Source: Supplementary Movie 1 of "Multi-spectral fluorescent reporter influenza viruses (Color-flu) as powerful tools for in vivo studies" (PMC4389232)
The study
The authors make influenza viruses carrying different fluorescent proteins and use them to follow infected cells, and the host cells around them, in mouse lungs.

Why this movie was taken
It is the uninfected comparison for a similar movie of infected lung. Lung tissue was harvested from a naive C57BL/6 mouse (no virus, so no viral reporter) and imaged by two-photon microscopy at 960 nm excitation. Red is PE-conjugated anti-CD11b, labelling alveolar macrophages; for the infected mice the antibody was injected intravenously 30 min before harvest, and the lung was kept in medium at 37 °C during imaging; the same is presumed here. Single panel. White dots are not explained, but probably mark cells being tracked; the paper shows tracks as coloured lines, and the colour bar labelled Time probably gives their time code. Printed clock 0:00:00 to 0:49:12; 158 frames, about 19 s apart if evenly spaced. Scale bar 40 µm.

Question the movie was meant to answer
How do CD11b+ macrophages in uninfected lung tissue behave over the observation period?

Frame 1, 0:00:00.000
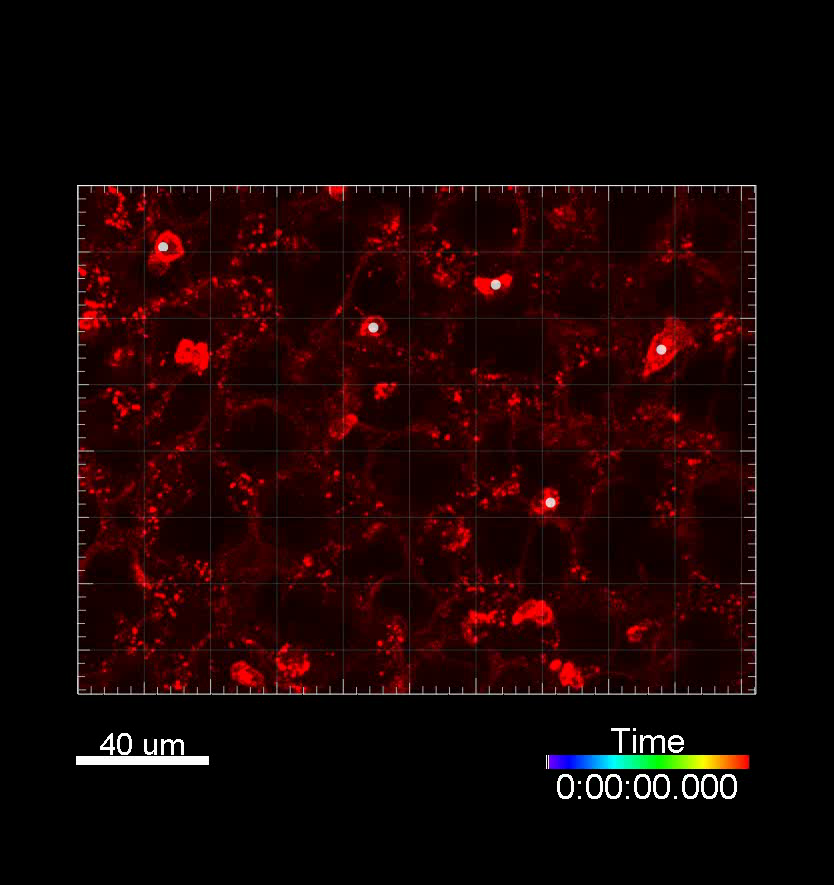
The CD11b+ leukocytes sit within the gas-exchange tissue of an uninfected lung, where thin septa packed with capillaries enclose the air-filled alveoli. The faint curved strands are probably those septa, and the dark rounded gaps, roughly 20-30 µm across, the airspaces. CD11b pairs with CD18 to form the integrin Mac-1, which helps myeloid cells adhere, crawl and take up opsonised particles. The authors call the labelled cells alveolar macrophages. In other work, however, resting mouse alveolar macrophages carry little CD11b, and a leukocyte antibody (anti-CD45) given intravenously barely stained alveolar or interstitial macrophages but reached nearly all patrolling monocytes (PMC6722135). Monocytes and neutrophils in the capillaries may therefore make up many of these cells.

About a dozen strongly labelled cells are scattered without a common focus, most about 7-12 µm long. Several show a bright rim around a dim centre, as expected for a surface integrin. Some are round, others elongated or crescent-shaped, and one bright body is two-lobed, either a pair in contact or one indented cell. Clusters of fine puncta between them could be internalised antibody, cell fragments or autofluorescent granules, so they need not be CD11b+ cells.

The experiment asks how far these cells move without virus, giving a baseline for infected lung. Elongation hints at crawling or confinement in a narrow capillary; one frame cannot show motility.

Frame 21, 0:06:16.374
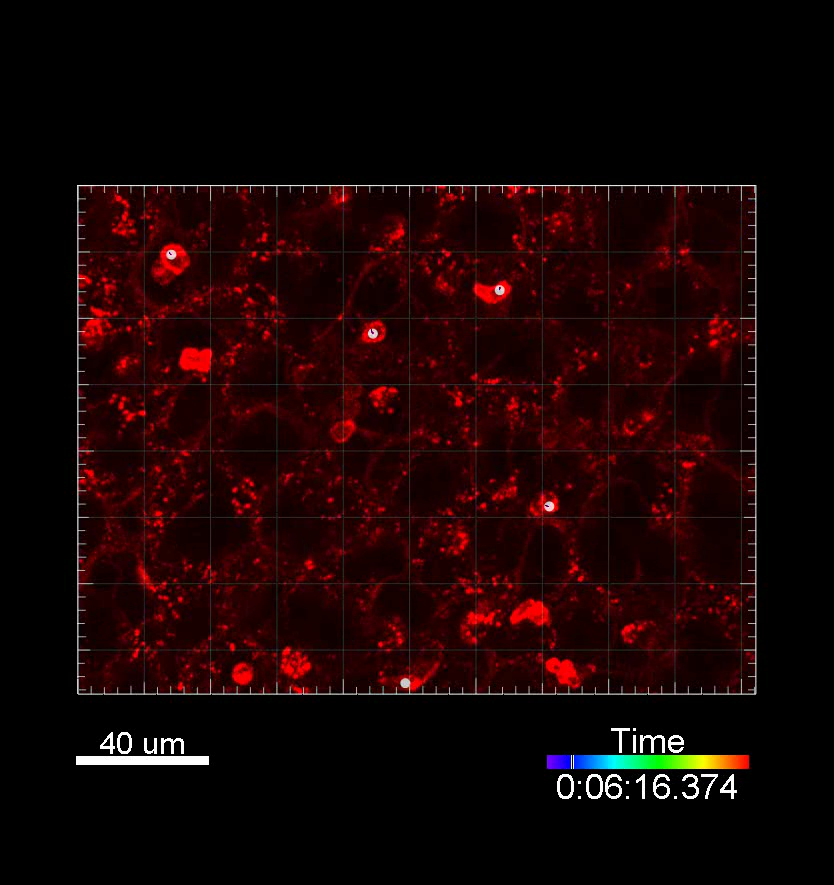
One CD11b+ cell is crawling rapidly while its labelled neighbours mostly stay put, so motility without virus is uneven from cell to cell. The large tapered cell covers about 19 µm in the first minute, turns, continues at roughly 10-13 µm/min and leaves the field by about five minutes. It broadens and then stretches as it turns, which fits amoeboid crawling driven by actin and myosin better than passive carriage, especially in an excised lung without circulation. In other work, monocytes and neutrophils reach such speeds, whereas resident alveolar macrophages are usually much slower; this cell could be one of the former, though CD11b alone cannot tell.

The other tracked cells, the two-lobed body and the puncta move only a few micrometres, much of it a shared tissue drift. The elongated cell among them barely travels, so shape alone does not predict migration. At the lower edge, another elongated CD11b+ cell has just appeared, probably crawling in from outside the field or from another depth.

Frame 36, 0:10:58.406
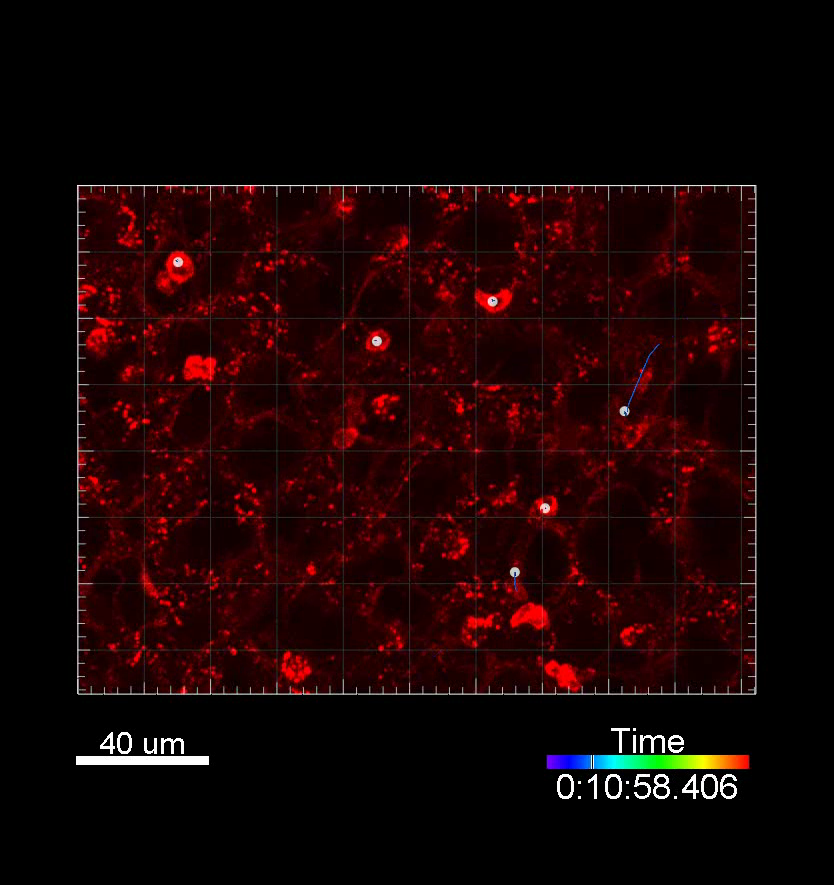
CD11b+ cells without virus still divide into a few crawlers and a mostly stationary majority. A dim, elongated cell comes in from the side of the field at about seven and a half minutes, curves, then follows a fairly straight path at roughly 14-16 µm/min, probably guided by a septum or capillary, though the strands are too faint to show which. It could be the earlier runner returning or a second cell. A much fainter body beside a large anchored crescent starts to crawl away along the edge of an airspace near the end, at about 4-5 µm/min.

The lower-edge cell crawls about 9 µm in its first 40 seconds, then slows sharply, rounds up, fades and vanishes by ten minutes. A rounded cell some 50 µm away along the same edge shrinks and disappears almost in place. Both probably left the optical section rather than died, so migration in depth would be underestimated here.

Near the top, the elongated cell bends into a crescent with little net travel, as in local probing or moulding to its niche. The other anchored cells shift only 1-3 µm, more toward the top than lower down, suggesting slight tissue deformation. No cells gather at a common site.

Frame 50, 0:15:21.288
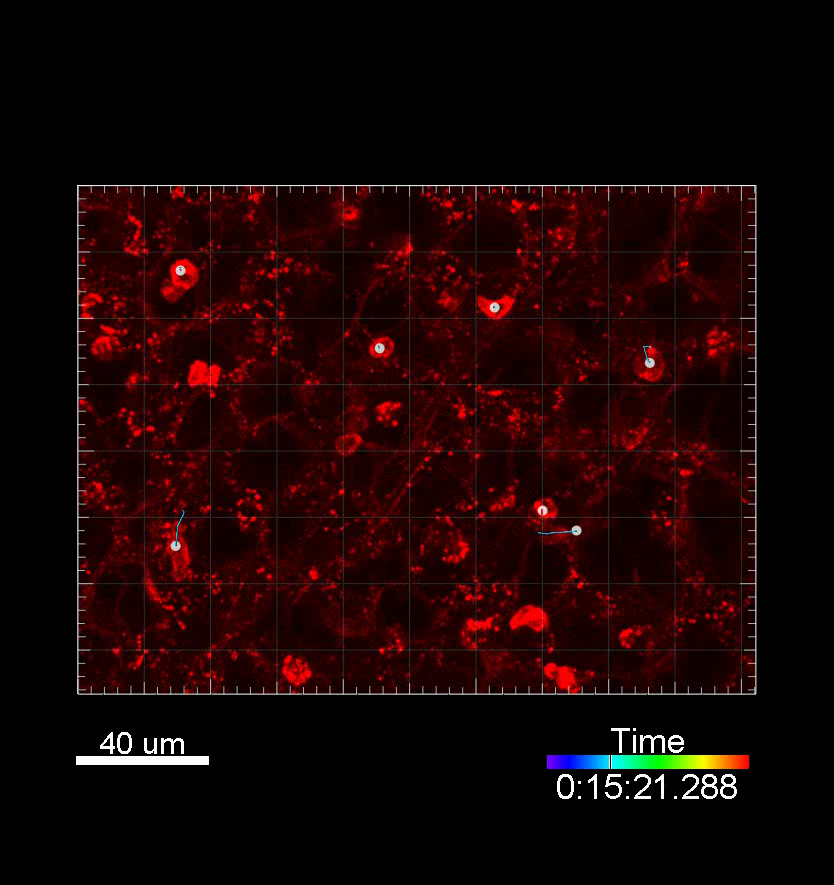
Even without virus, CD11b+ cells change direction as they crawl, as though patrolling locally. The fast cell beside the septum reverses and goes back along its own path at 13-14 µm/min for about 1.5 min. It then slows to a few µm/min, turns back again and rounds up, so its earlier straight run was only one leg of a confined search. Reversal implies it rebuilt its actin-rich front at the opposite end, since passive carriage would hardly send it back.

A faint cell lower down, of uncertain identity, crawls at roughly 5-9 µm/min, slowing briefly to turn about 90°. Its path bends around a dark airspace, which supports guidance along the septal wall, and it passes an anchored cell without stopping.

A third crawler emerges in place at about 13 min, elongates and speeds up from 3 to about 10 µm/min. Arrival from another depth fits better than sudden CD11b expression. The anchored cells shift about 1-2.5 µm together, probably with the tissue.

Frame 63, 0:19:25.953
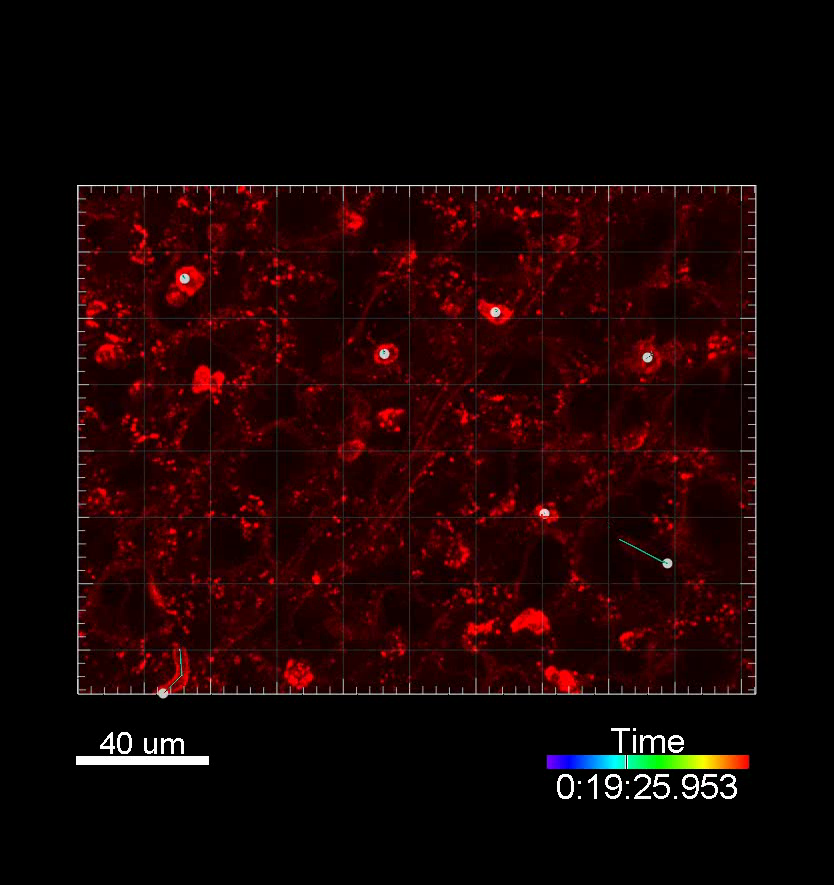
The third crawler now shows the clearest amoeboid migration so far. This CD11b+ cell covers roughly 45 µm in four minutes, peaking near 18 µm/min, slowing to 8-9, then reaching about 12 as it turns at the lower edge. Its leading end swells, then sends out a narrow process, and the body follows as a thin tube bent to the same path. This suggests actin-driven extension at the front and myosin contraction at the rear in a narrow channel, perhaps a capillary, though no wall is resolved.

The faint cell beside the airspace moves in bursts: it nearly stops for about 1.5 min, turns, runs at about 15 µm/min, then slows again. The earlier reverser now only stretches and rounds within a few micrometres, so fast crawling is a temporary state. Another labelled cell appears briefly at the lower edge, then is gone. Anchored neighbours shift together by 1-3 µm, probably tissue drift, and none joins the crawlers.

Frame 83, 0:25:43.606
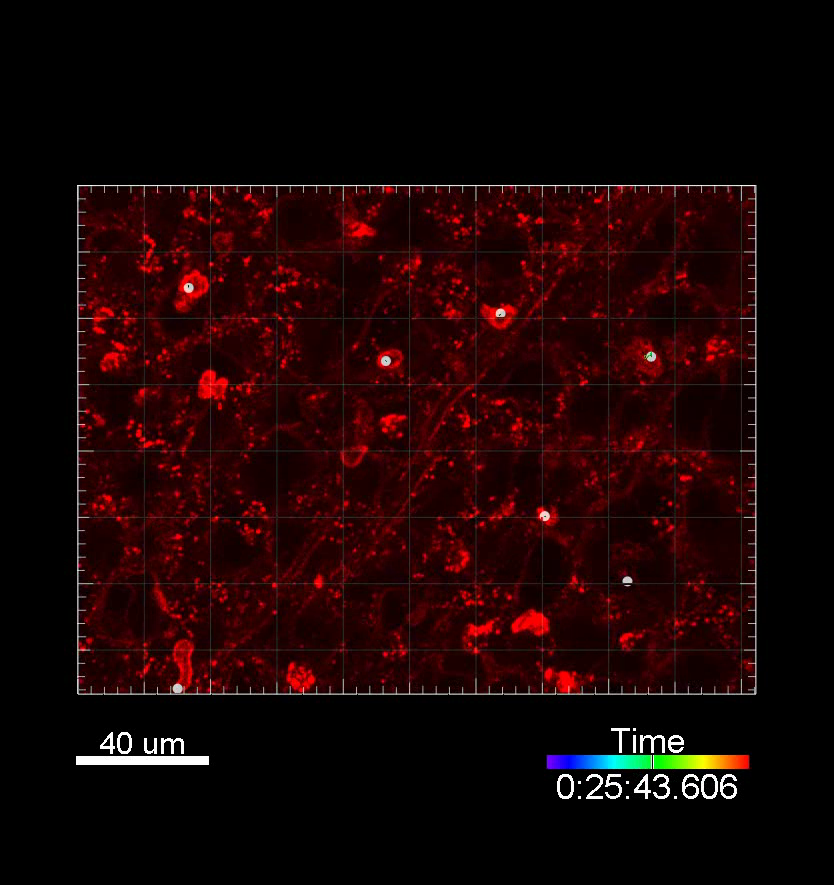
The crawling CD11b+ cells have mostly paused, so fast migration in this uninfected lung comes in bouts. The tubular cell at the lower edge stops advancing. Its narrow end draws back a few micrometres, while its former rear swells and creeps about 4-5 µm inward by about 23 min, against a small tissue drift of about 1 µm the other way, so the cell becomes club-shaped. Actomyosin contraction could be pushing cytoplasm back as the cell loses its front, perhaps before repolarising, but no reversed run follows yet.

The faint cell beside the airspace hesitates and shortens from a streak into a compact body. At about 22-23.5 min it doubles back some 7 µm, at roughly 5-6 µm/min, and then its body settles in place. From about 24.5 min its marker swings toward the lower edge, but the body stays behind and only a short, dim arm seems to reach that way, so this looks more like probing than crawling. The signal is too weak to be sure. The earlier reverser stays confined, broadening in place.

Anchored cells shift about 2-3 µm in the upper field but 1 µm or less lower down, which fits tissue deformation. Several change outline, including one crescent that opens into a cup. The two-lobed body stays together, and no cluster forms.

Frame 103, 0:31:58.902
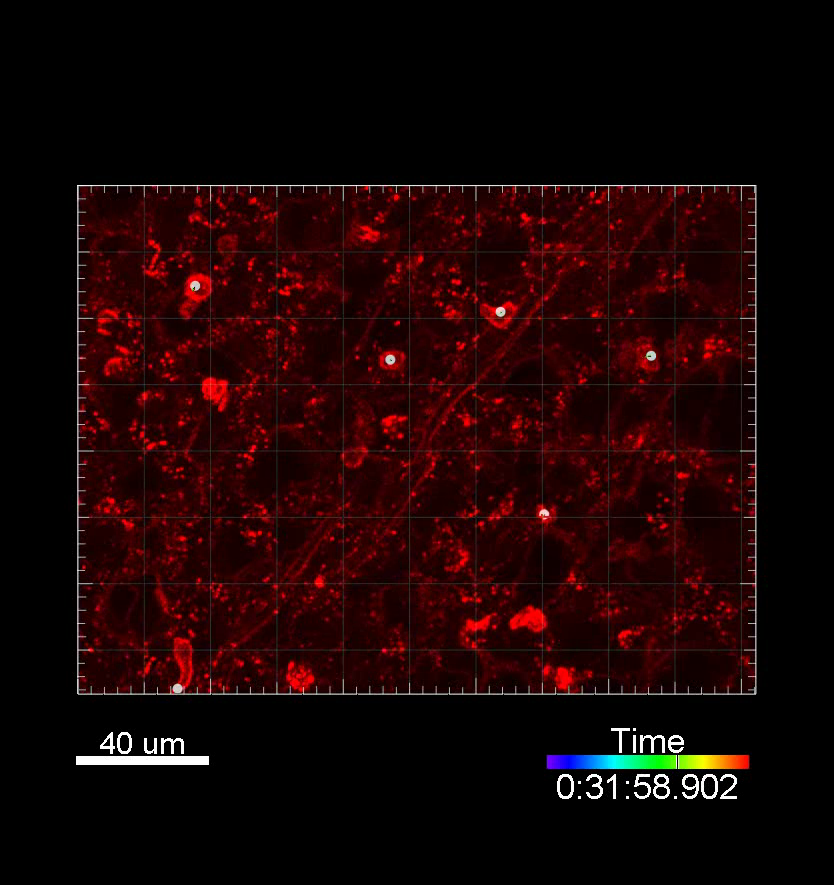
No CD11b+ cell makes a long run in this interval, so the uninfected lung's few crawlers are in a lull and most labelled cells change shape in place. The faint cell beside the airspace stays where it settled: its marker returns to the body within the first minute, as if a short arm toward the lower edge were drawn back. Its track ends by about 29 min, yet a dim body remains at the same spot for at least another two minutes. The tracking was lost there, and nothing indicates death or departure.

The tubular cell stays stalled, its wide end becoming more angular, so its earlier contraction has not led to repolarisation. Its narrow end meets the field edge, however, and activity beyond is hidden. The earlier reverser only jitters within about 3 µm and dims.

The two-lobed body draws in its upper lobe and extends a short finger of about 3-4 µm below, more than the local drift. This suggests cortical remodelling by a living cell that remains anchored. Its upper neighbours shift together by about 2 µm, as before, so their displacement is mostly tissue movement.

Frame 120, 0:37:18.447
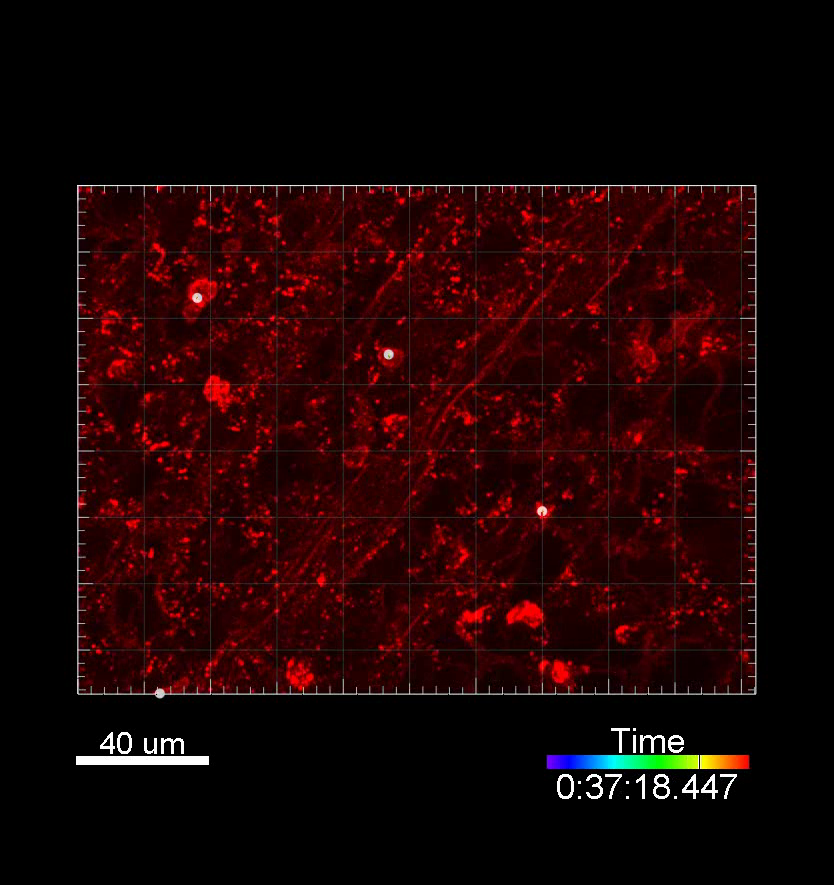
Crawling resumes after the lull, which supports bouts of migration without virus. From about 32.5 min the tubular CD11b+ cell at the lower edge draws its wide rear forward by about 11-14 µm in four minutes, only some 3 µm/min, until just a dim stub shows at the edge. It therefore continues in its original direction, probably by rear actomyosin contraction, so its stall ended in onward movement and not in reversal.

At about 35 min a dim cell enters high on the side nearest the earlier reverser. It stretches into an elongated body more than 20 µm long and crawls toward that cell at roughly 10-13 µm/min, the only fast run here. The reverser stays in place but broadens and sends up a faint process. The two come close, but one approach does not show attraction.

The crescent-shaped cell near the upper septum fades in place until only puncta remain, while nearby strands sharpen. A shift in tissue depth therefore explains its loss better than death or departure. Most other bright cells stay anchored, and no cluster forms.

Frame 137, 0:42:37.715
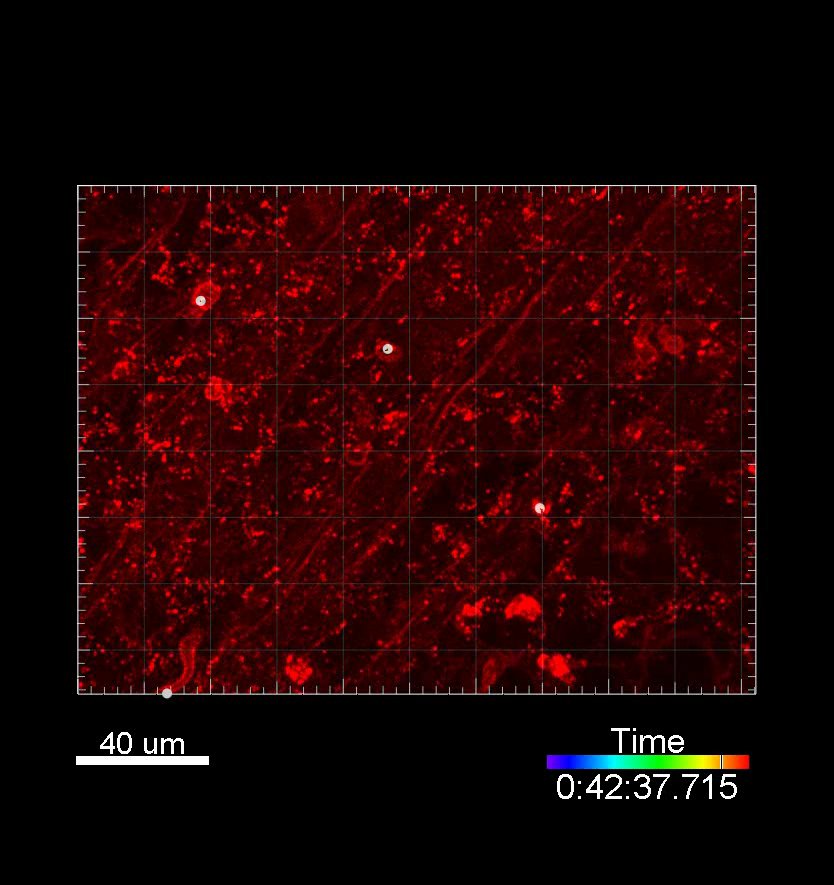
A CD11b+ crawler at the lower edge now pushes back into the field, so direction switching remains part of migration without virus. A dim stub of the tubular cell stays at the edge until about 39 min. From there a blunt end advances along the same curved path, at about 4 µm/min at first and then 2-3 µm/min, until roughly 19 µm of body is visible. The stub never disappears and carries the same tracking marker, so this is probably the tubular cell. Its long stall, its onward slip and this reversal then form a sequence of separate steps, with a new front built at the former rear.

The cell approaching the earlier reverser stops beside it by about 39 min, rounds up and stays there with a rimmed outline. The pair remain close but distinct, which could be brief contact or simply a shared niche.

Another dim, elongated cell emerges at the lower edge beside an anchored bright cell after about 40.5 min. Upper anchored cells dim while strands appear around them, which fits continued depth drift better than loss of CD11b. The other anchored cells shift only 1-2 µm.

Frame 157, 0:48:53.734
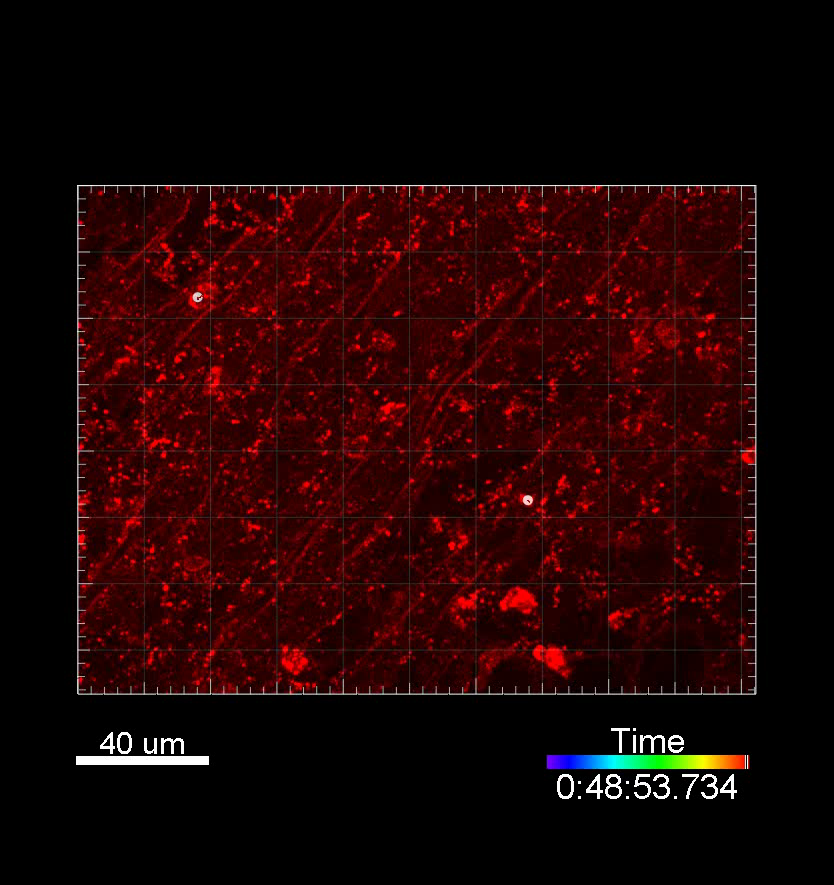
The CD11b+ crawler at the lower edge completes its reversal. Its whole body comes into view within a minute, blunt end leading and a thin tail behind. It then crawls inward along its earlier path at about 6-7 µm/min, rising to roughly 10, before turning sideways and stopping near 46 min. There it shortens into a crescent and then a faint rimmed oval, as expected if a polarised cell loses its front and its tail contracts. Its fading could also reflect movement in depth; nothing shows death.

The other dim cell at the lower edge bends into an arch along an airspace margin, next to the anchored bright cell, and stays there, so it has settled after a short entry.

The pair beside the earlier reverser stay close but dim, and the upper labelled cells dim or shrink while strands sharpen, which supports continued depth drift. Most anchored lower cells shift together by about 2.5-3 µm, so their crawling remains negligible. In this uninfected lung, CD11b+ cells combine a settled majority with a few intermittent, direction-switching crawlers, without visible clustering.

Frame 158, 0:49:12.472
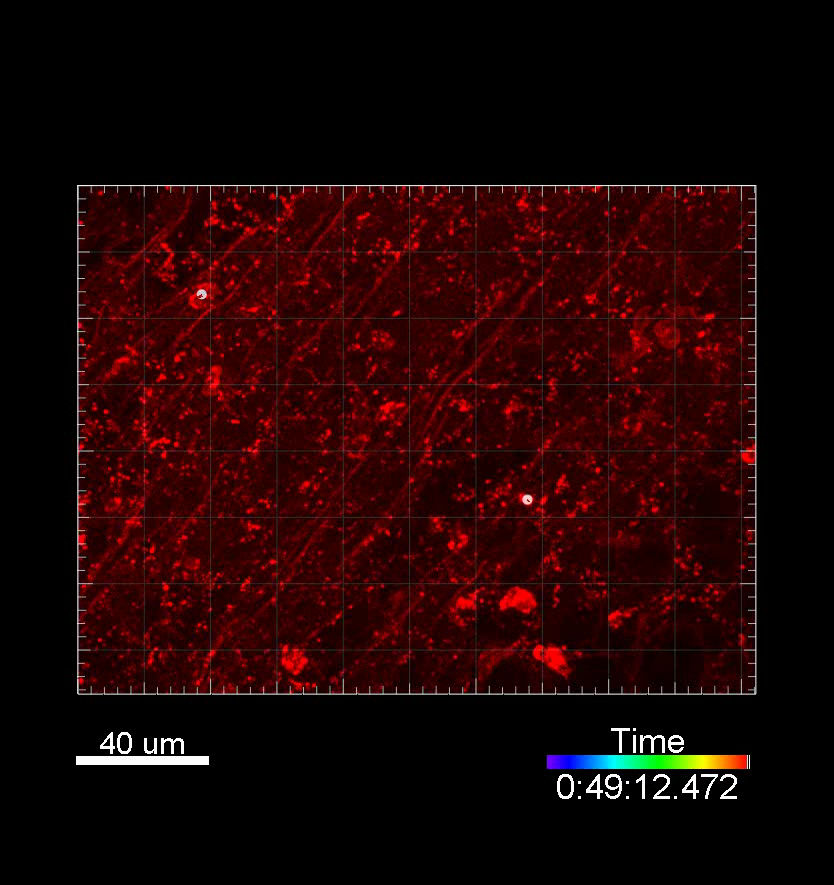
The CD11b+ cells remain in their settled state through the last 19 seconds, and no new migration or clustering begins. The bright anchored cells near the lower airspace keep their positions and outlines. The rimmed cell near the upper septum also stays essentially in place: its tracking marker shifts about 1.5 µm, but its rim hardly follows, so this is more likely a small shape change or a shift in the fitted centre than crawling. A faint oval in the lower field looks smaller and less clearly rimmed, but one frame cannot separate rounding from a change in depth. Several septal strands look slightly sharper, in line with the depth drift already noted.

The pause does not mean the crawlers have lost motility, since earlier lulls outlasted it. Over 49 minutes, this uninfected lung shows mostly anchored CD11b+ cells and a few intermittent crawlers, a baseline for the infected tissue. The drift and the uncertain identity of the labelled cells limit how closely it can be compared.

